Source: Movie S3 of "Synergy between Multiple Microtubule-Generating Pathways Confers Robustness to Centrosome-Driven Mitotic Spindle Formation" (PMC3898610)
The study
The authors film living Drosophila syncytial blastoderm embryos, in which many nuclei divide at the same time in a common cytoplasm, and use mutants, injected interfering antibodies and cold treatment to test how the microtubules of the mitotic spindle are generated.

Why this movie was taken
It is part of the basic description of D-HURP (also called Mars), the fly homolog of the human spindle assembly factor HURP, in normally cycling embryos; no cold treatment or antibody injection is mentioned for this movie. The embryo expresses GFP-D-HURP, driven by a maternal GAL4. Single panel, grey scale: brightness reports GFP-D-HURP only; DNA, microtubules and centrosomes have no separate marker. Spinning disc confocal, 60x objective, five slices per stack, 22°C; display as a projection is likely but not stated for this movie. Field of view 53.11 × 33.54 µm. The printed clock runs from 00:00 to 04:08, apparently minutes:seconds; the frame interval is not stated.

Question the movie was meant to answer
Where is GFP-D-HURP found during a syncytial division, and does its location change with time?

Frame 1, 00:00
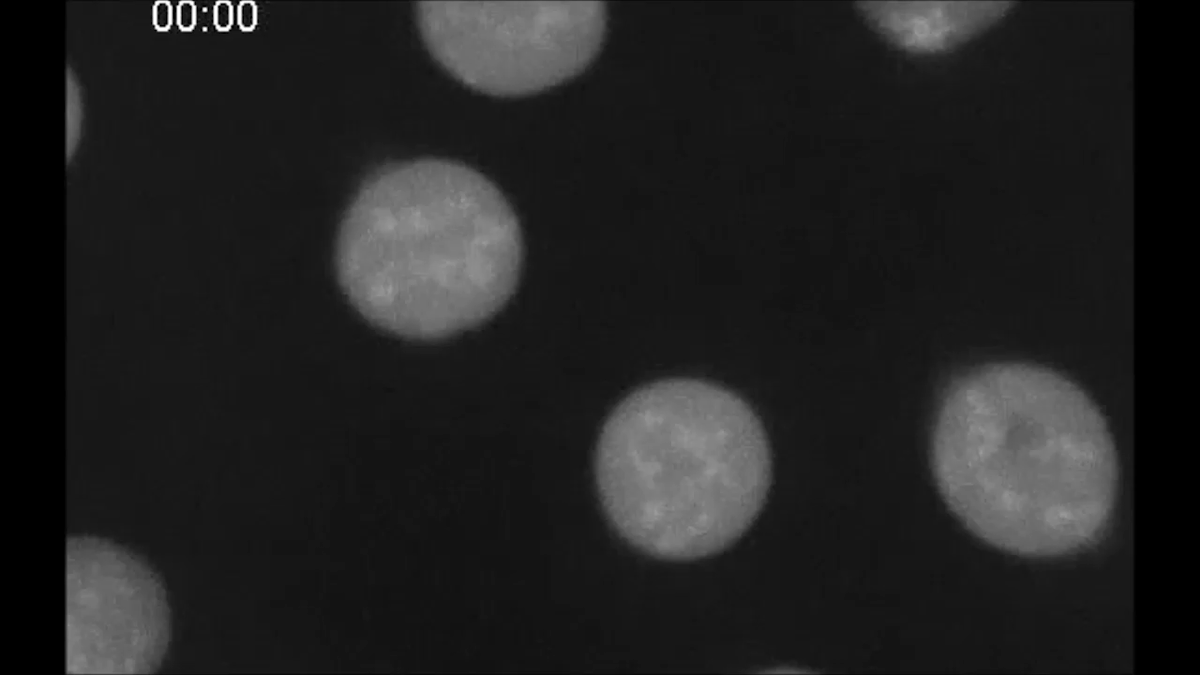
Each nucleus is concentrating GFP-D-HURP behind a nuclear envelope that still works as a barrier: the nuclei are sharply outlined bodies about 8–10 µm across, several times brighter than the shared cytoplasm between them. Most are round, but the rightmost is already drawn out to tapered ends, and a neighbour cut off by the field edge has a bright patch near its visible tip.

In the syncytial blastoderm, nuclei lie under the embryo surface without complete cell membranes and alternate rapidly between DNA replication and mitosis, nearly in step. Known from other work, each nucleus has a pair of centrosomes that nucleate microtubules; when Cdk1 activity rises, the envelope opens first near the poles, and microtubules from centrosomes, around chromatin and from existing microtubules build the spindle. HURP proteins bind microtubules, and human HURP stabilises kinetochore fibres near chromosomes under control of Ran and importin-β. This movie asks where D-HURP goes as the fly nucleus passes through that sequence.

The state is before spindle assembly, since no nucleus contains fibres; the tapered nucleus and the bright tip favour late prophase over interphase. Brighter patches within the nuclei may be D-HURP enriched on condensing chromatin, but without a DNA marker this is a guess. Nuclear import probably keeps this microtubule binder away from cytoplasmic microtubules: no asters or centrosomes are labelled, although they should be present outside the envelope.

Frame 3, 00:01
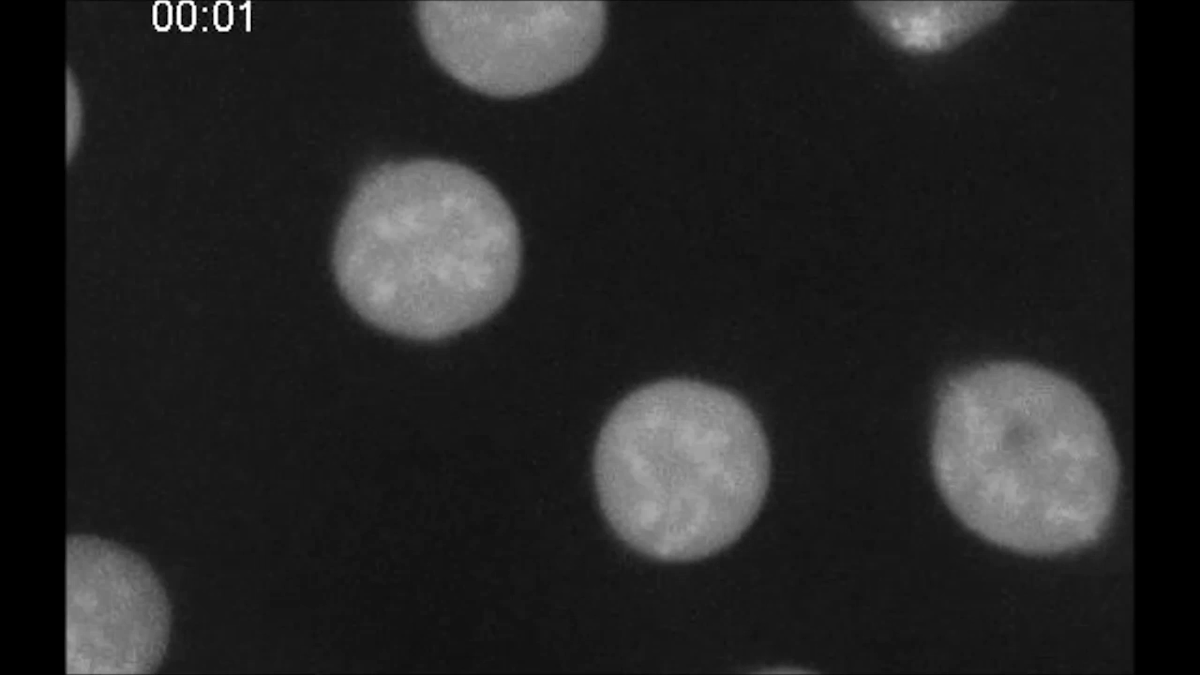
The nuclei still hold D-HURP behind a working barrier: over this one second the nuclear interior stays about six times brighter than the cytoplasm, and no fibres form inside any nucleus. The bright patches keep roughly their places, so they are probably real local enrichment, perhaps on condensing chromatin, rather than noise. All three whole nuclei brighten in a single step by the same fraction, about a fifth, which is too fast and too uniform for import, so it is a display change.

The rightmost nucleus keeps its tapered shape, and the neighbour at the field edge keeps the bright patch near its tip. The taper looks marginally sharper now, and another nucleus shows a faint corner, but these differences are too small to call events. Such tips may be where centrosomes and their microtubules press on the envelope, which would suit late prophase with some nuclei slightly ahead, but centrosomes are unmarked here.

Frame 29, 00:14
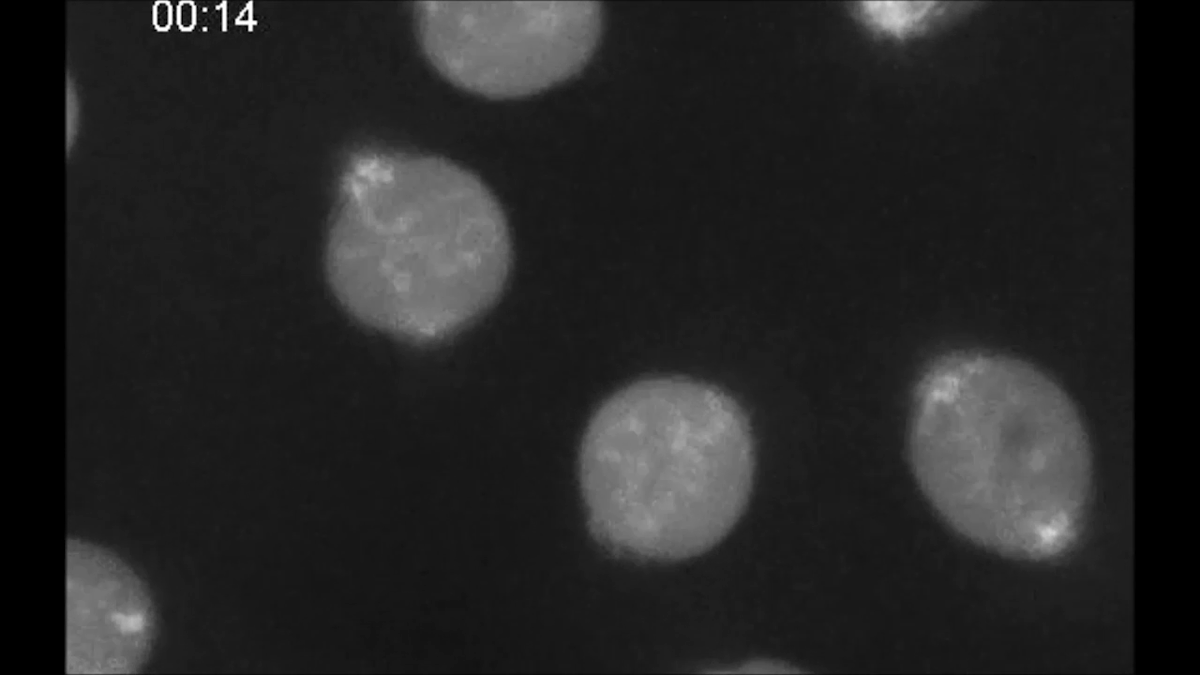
The nuclei are entering mitosis, and D-HURP is gathering at their future spindle poles. In the rightmost nucleus, bright clusters grow at both tapered ends, the lower one leading slightly. The left nucleus gains a cluster that bulges beyond its round outline and a weaker one nearly opposite. These positions fit centrosomes, so the envelope is probably opening there first. Other work did not detect full-length Mars on centrosomes or centrosomal microtubules (PMC3617137), so binding to microtubules as they enter the nuclear space fits best. Gathering within about ten seconds suggests binding of existing protein rather than new synthesis.

The barrier is also starting to leak. Each whole nucleus has lost roughly 12–20% of its signal above cytoplasmic level since 00:01, the advanced rightmost most and the central least, while the cytoplasm has brightened by about a tenth and a faint halo is growing around the rightmost and central nuclei. Display brightness seems balanced frame by frame, so only such relative changes count, but bleaching would not make a halo. Most D-HURP is still inside, and the rest of each outline stays sharp.

Timing is staggered: the central nucleus has no clear cluster, only a roughened edge, while the upper-right neighbour is furthest along. Its bright tip at 00:01 was therefore probably already this pole accumulation, making late prophase much likelier than interphase.

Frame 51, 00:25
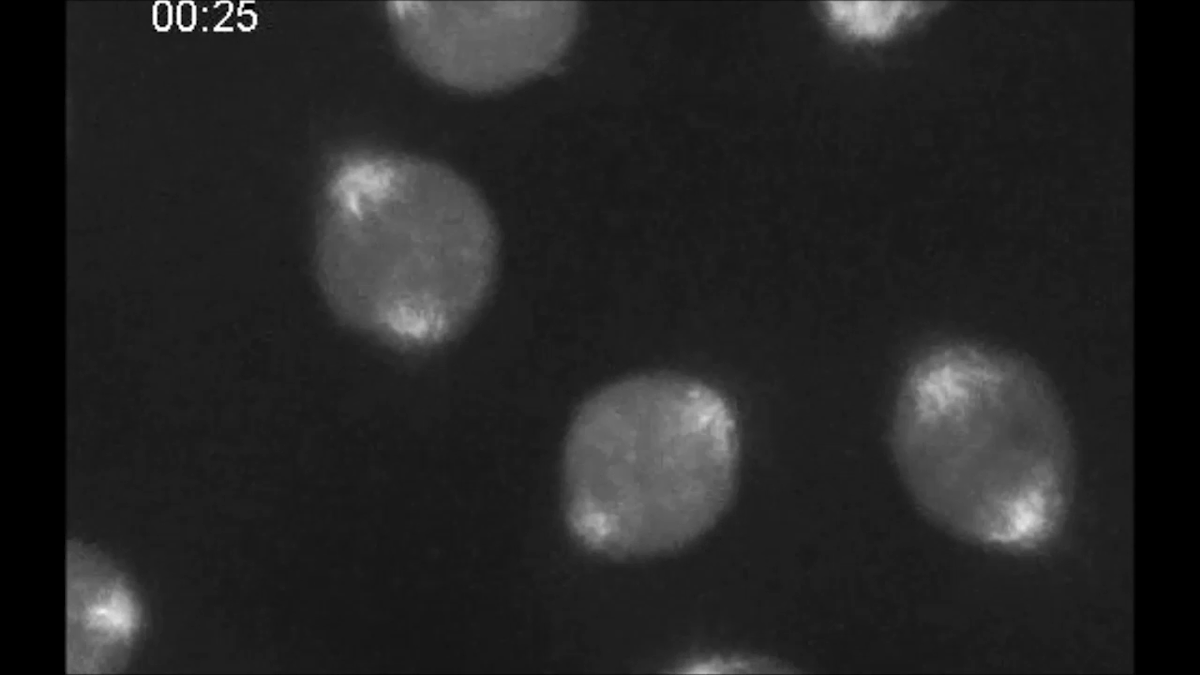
The nuclei are losing D-HURP in two directions: onto two growing polar microtubule arrays and out into the cytoplasm. The central nucleus, which lacked clear clusters, now gains one at its upper right and, a few seconds later, another nearly opposite. It thus repeats its neighbours' sequence about ten seconds late, including one pole leading the other. In the left and rightmost nuclei, the clusters widen into streaky fans that reach inward, probably because centrosomal microtubules are growing through openings in the envelope and D-HURP is binding along them.

The interiors dim and their patches fade, most clearly in the more advanced left and rightmost nuclei. Counting the poles, each whole nucleus now holds about a quarter to a third less D-HURP above cytoplasmic level than at 00:01, while the cytoplasm is about a fifth brighter. A halo surrounds the rightmost nucleus and has grown later around the central one, as expected for protein escaping through an opening envelope; bleaching would dim all nuclei alike and make no halo.

The nuclear outlines persist because the interiors are still three to four times brighter than the cytoplasm. No fibres yet span a nucleus from pole to pole, placing these nuclei around the prophase–prometaphase transition.

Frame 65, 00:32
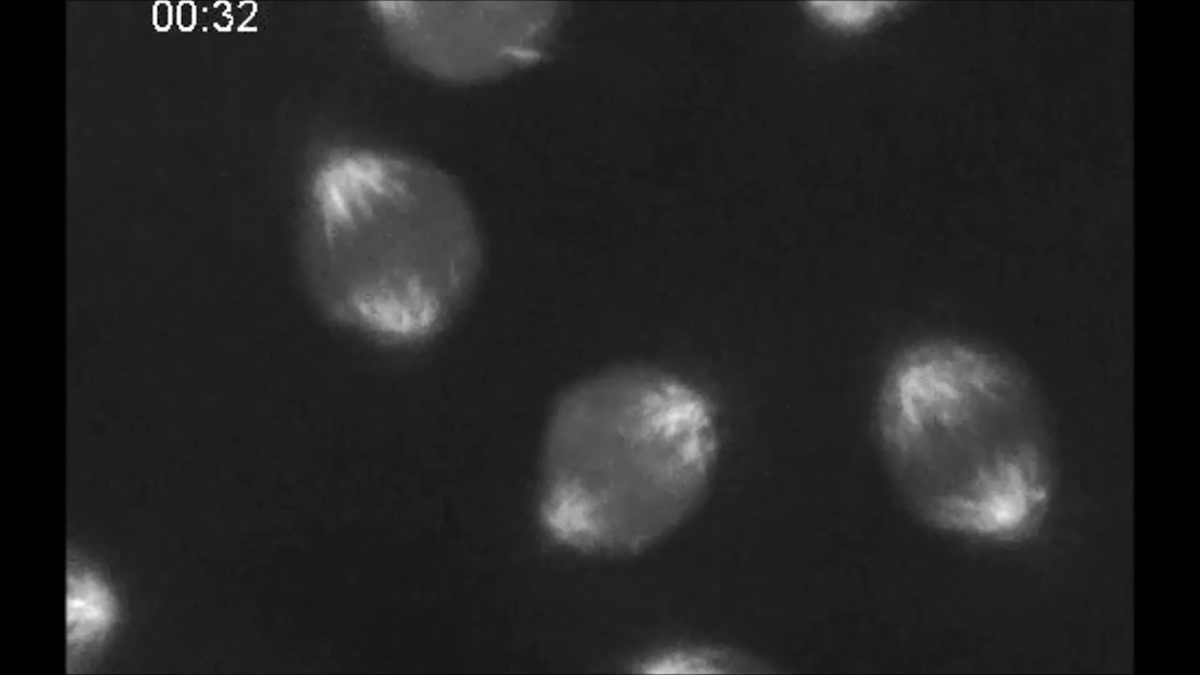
The nuclei are building half-spindles from each pole inward, and D-HURP is marking them as they grow. The compact fans at 00:25 have become separate tapering bundles aimed at the nuclear centre, clearest at the upper poles of the left and rightmost nuclei. The left one's fibres gain roughly 1–1.5 µm in seven seconds, compatible with microtubule polymerisation, although D-HURP loading onto existing microtubules could look the same.

D-HURP labels these inward fibres but no asters pointing into the cytoplasm, even though the nuclei have by now released about a third of their earlier excess and the cytoplasm is over a quarter brighter than at 00:01. Confinement alone is therefore a weak explanation; dilution, or binding favoured near chromatin, is a guess. Other work likewise did not detect Mars on centrosomal microtubules (PMC3617137). A fibre-poor zone remains between the poles, probably occupied by chromosomes.

The upper nucleus now shows its second pole as a lone streak entering from the rim, so it lags its neighbours. A faint streak also appears at the left nucleus's side, away from both poles; it may be a stray polar fibre or local nucleation.

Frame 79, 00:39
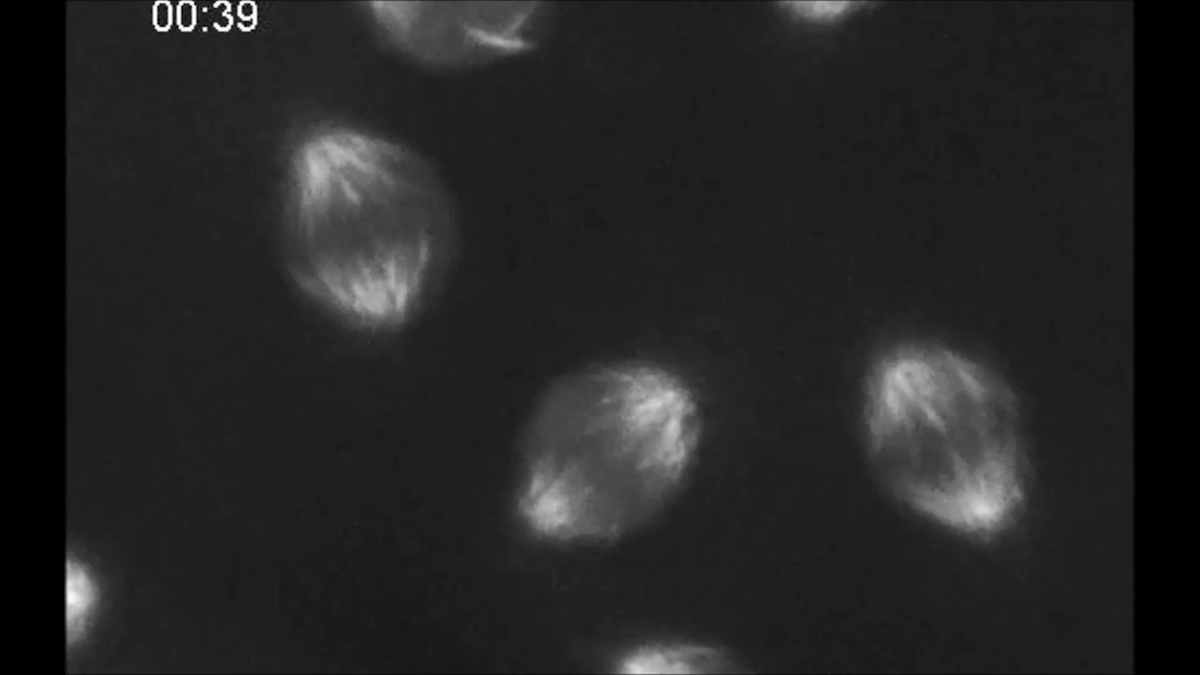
The nuclei are turning paired polar fans into bipolar spindles, and D-HURP keeps loading along the fibres as they reach the centre. The rightmost nucleus leads: bundles from its two poles now nearly meet along the flanks, and its outline narrows into a spindle shape. In the left nucleus, the lower fan resolves into separate bundles aimed at a dim equator, where chromosomes probably sit and D-HURP-coated fibres remain sparse. This is probably prometaphase, when such bundles could be capturing kinetochores, though neither is marked.

The left nucleus's side streak now lines up with a bundle from the lower pole, favouring a polar fibre over local nucleation, although a locally made fibre could also have joined it.

D-HURP outside the fibres has faded further in the left nucleus, whereas the central one keeps more of it and still lags. The upper nucleus's lone streak lengthens and gains a second branch. The escaping protein continues to raise the cytoplasmic level, now about a third above 00:01, and the halo around the leading rightmost nucleus is already fading as its release slows. No asters become visible.

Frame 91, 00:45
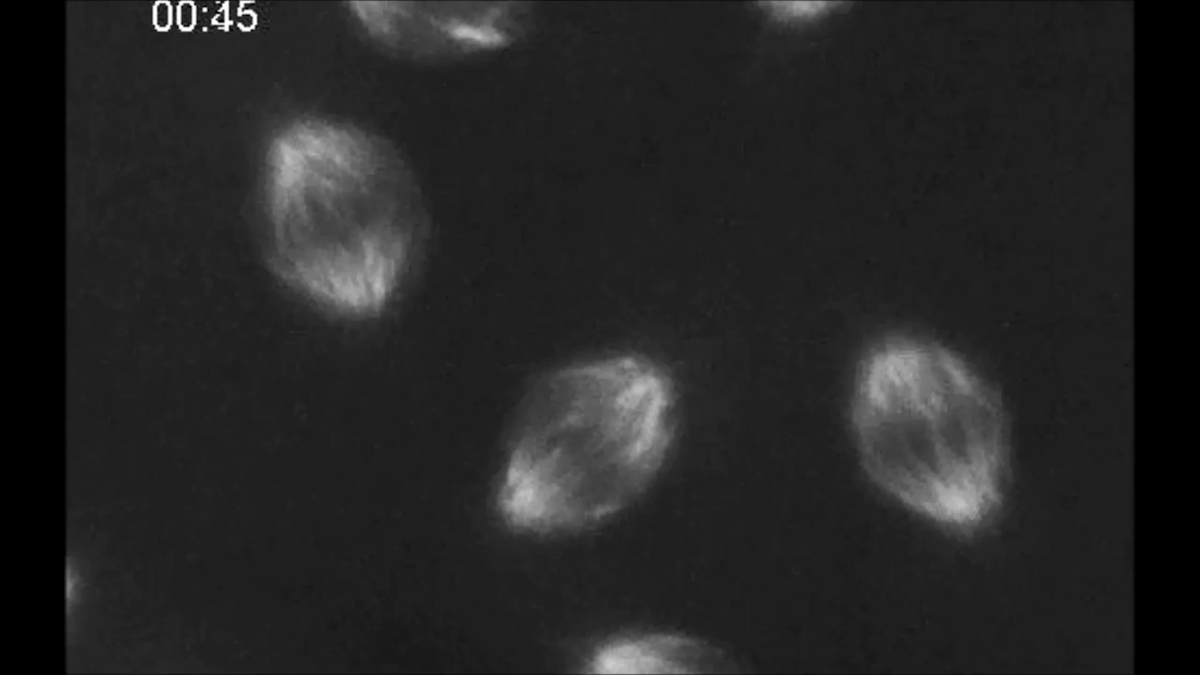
The central nucleus catches up over these six seconds, turning its two polar fans into a bipolar spindle. D-HURP-coated fibres lengthen from both poles, first across the interior and then along the upper-left flank, which had held only diffuse protein at 00:39. The outline narrows towards a spindle shape as its bright polar clusters spread into longer bundles. Microtubule growth with D-HURP loading is likely, although loading onto microtubules already there remains possible.

In the rightmost and left nuclei, fibres now curve almost continuously from pole to pole along the flanks, around dim central gaps. Chromosomes probably occupy these gaps and exclude fibres, so any earlier D-HURP enrichment on chromatin is no longer evident.

Release into the cytoplasm is nearly over: the whole nuclei hold some 40–45% less D-HURP above cytoplasmic level than at 00:01, and the halos around the central and rightmost ones have largely faded. The left nucleus still holds a faint, rounded haze beyond its fibres, so some unbound protein remains inside. This fits the semi-closed mitosis known in these embryos, where the envelope becomes leaky while membranes persist around the spindle. The stage is probably prometaphase.

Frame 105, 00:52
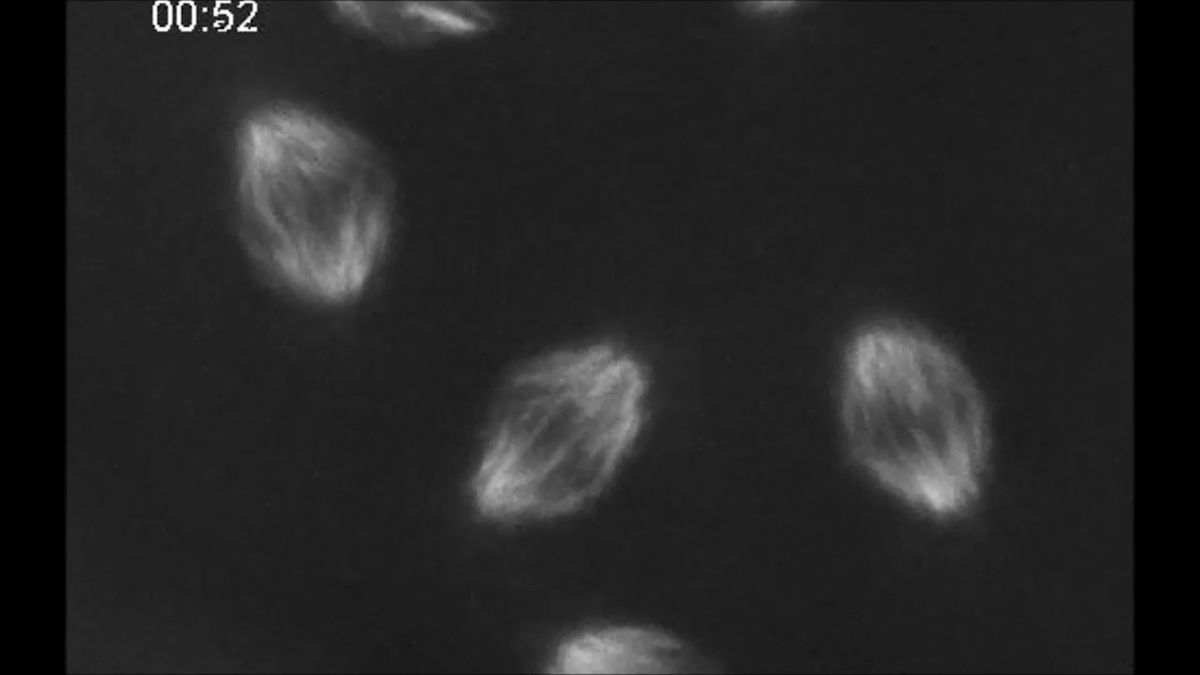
The three central spindles are filling in rather than elongating: D-HURP-coated fibres now run through their interiors as well as along their flanks, while the pole-to-pole distance stays roughly 10.5–11 µm. The central spindle changes most. Over the first few seconds, strands from its lower pole push into the dim middle, and by the end several nearly parallel bundles reach towards the opposite pole. Its bright polar clusters stand out less as signal spreads along the fibres, so D-HURP is becoming a marker of the whole spindle, not just its poles. Growing microtubules, new ones branching from existing fibres, or D-HURP loading could all contribute.

In the left spindle, fibres replace part of the rounded haze along its flank, consistent with remaining unbound protein being captured. The cytoplasm stops brightening by about 00:50, so net release has ended with a little over half of the early nuclear signal left on or in the spindles.

Dark gaps persist between bundles, probably where chromosomes sit, but they form no clean equatorial band. That does not fix the stage: in this study's embryos with labelled tubulin and histone, chromosomes line up within about half a minute of half-spindles forming, and metaphase fibres still show no dark band. Prometaphase and metaphase are both possible. Asters remain undetected.

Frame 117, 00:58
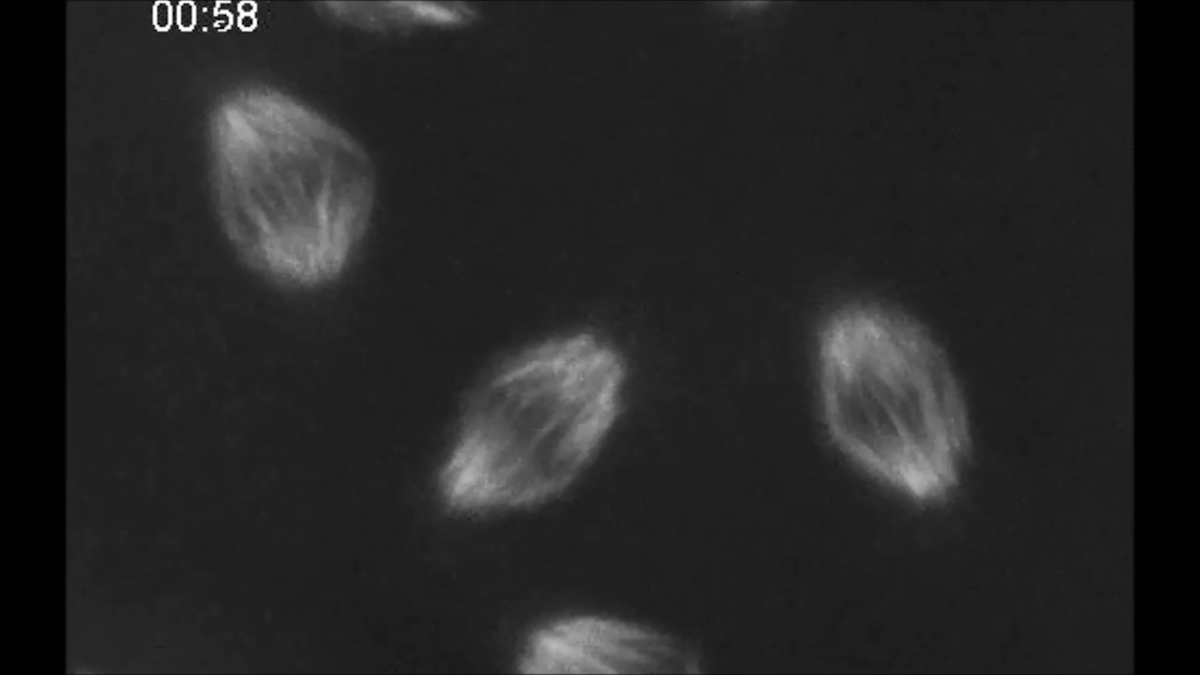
The spindles are reorganising their fibres at nearly constant length, with D-HURP following discrete bundles that keep shifting. In the left spindle, the lower pole's broad fan resolves within about three seconds into a sharp bundle that reaches the dim middle and lasts to the end of this interval. Its apparent end there would suit a kinetochore fibre, but with neither kinetochores nor chromosomes marked it could also be an interpolar fibre leaving the imaged slices. Bundling of existing microtubules by motors or crosslinkers, with some D-HURP loading, is more likely than wholesale new growth.

The central spindle qualifies the earlier "filling in": several interior strands weaken and a dim, eye-shaped gap opens between strong flanking bundles, probably as chromosomes and fibres rearrange, though rotation or focus could contribute. No clean equatorial band appears, but control metaphase spindles with labelled tubulin show none either, so the stage stays open between prometaphase and metaphase. The spindles also move together by roughly 1.5 µm, indicating cortical flow or embryo drift rather than individual spindle movement.

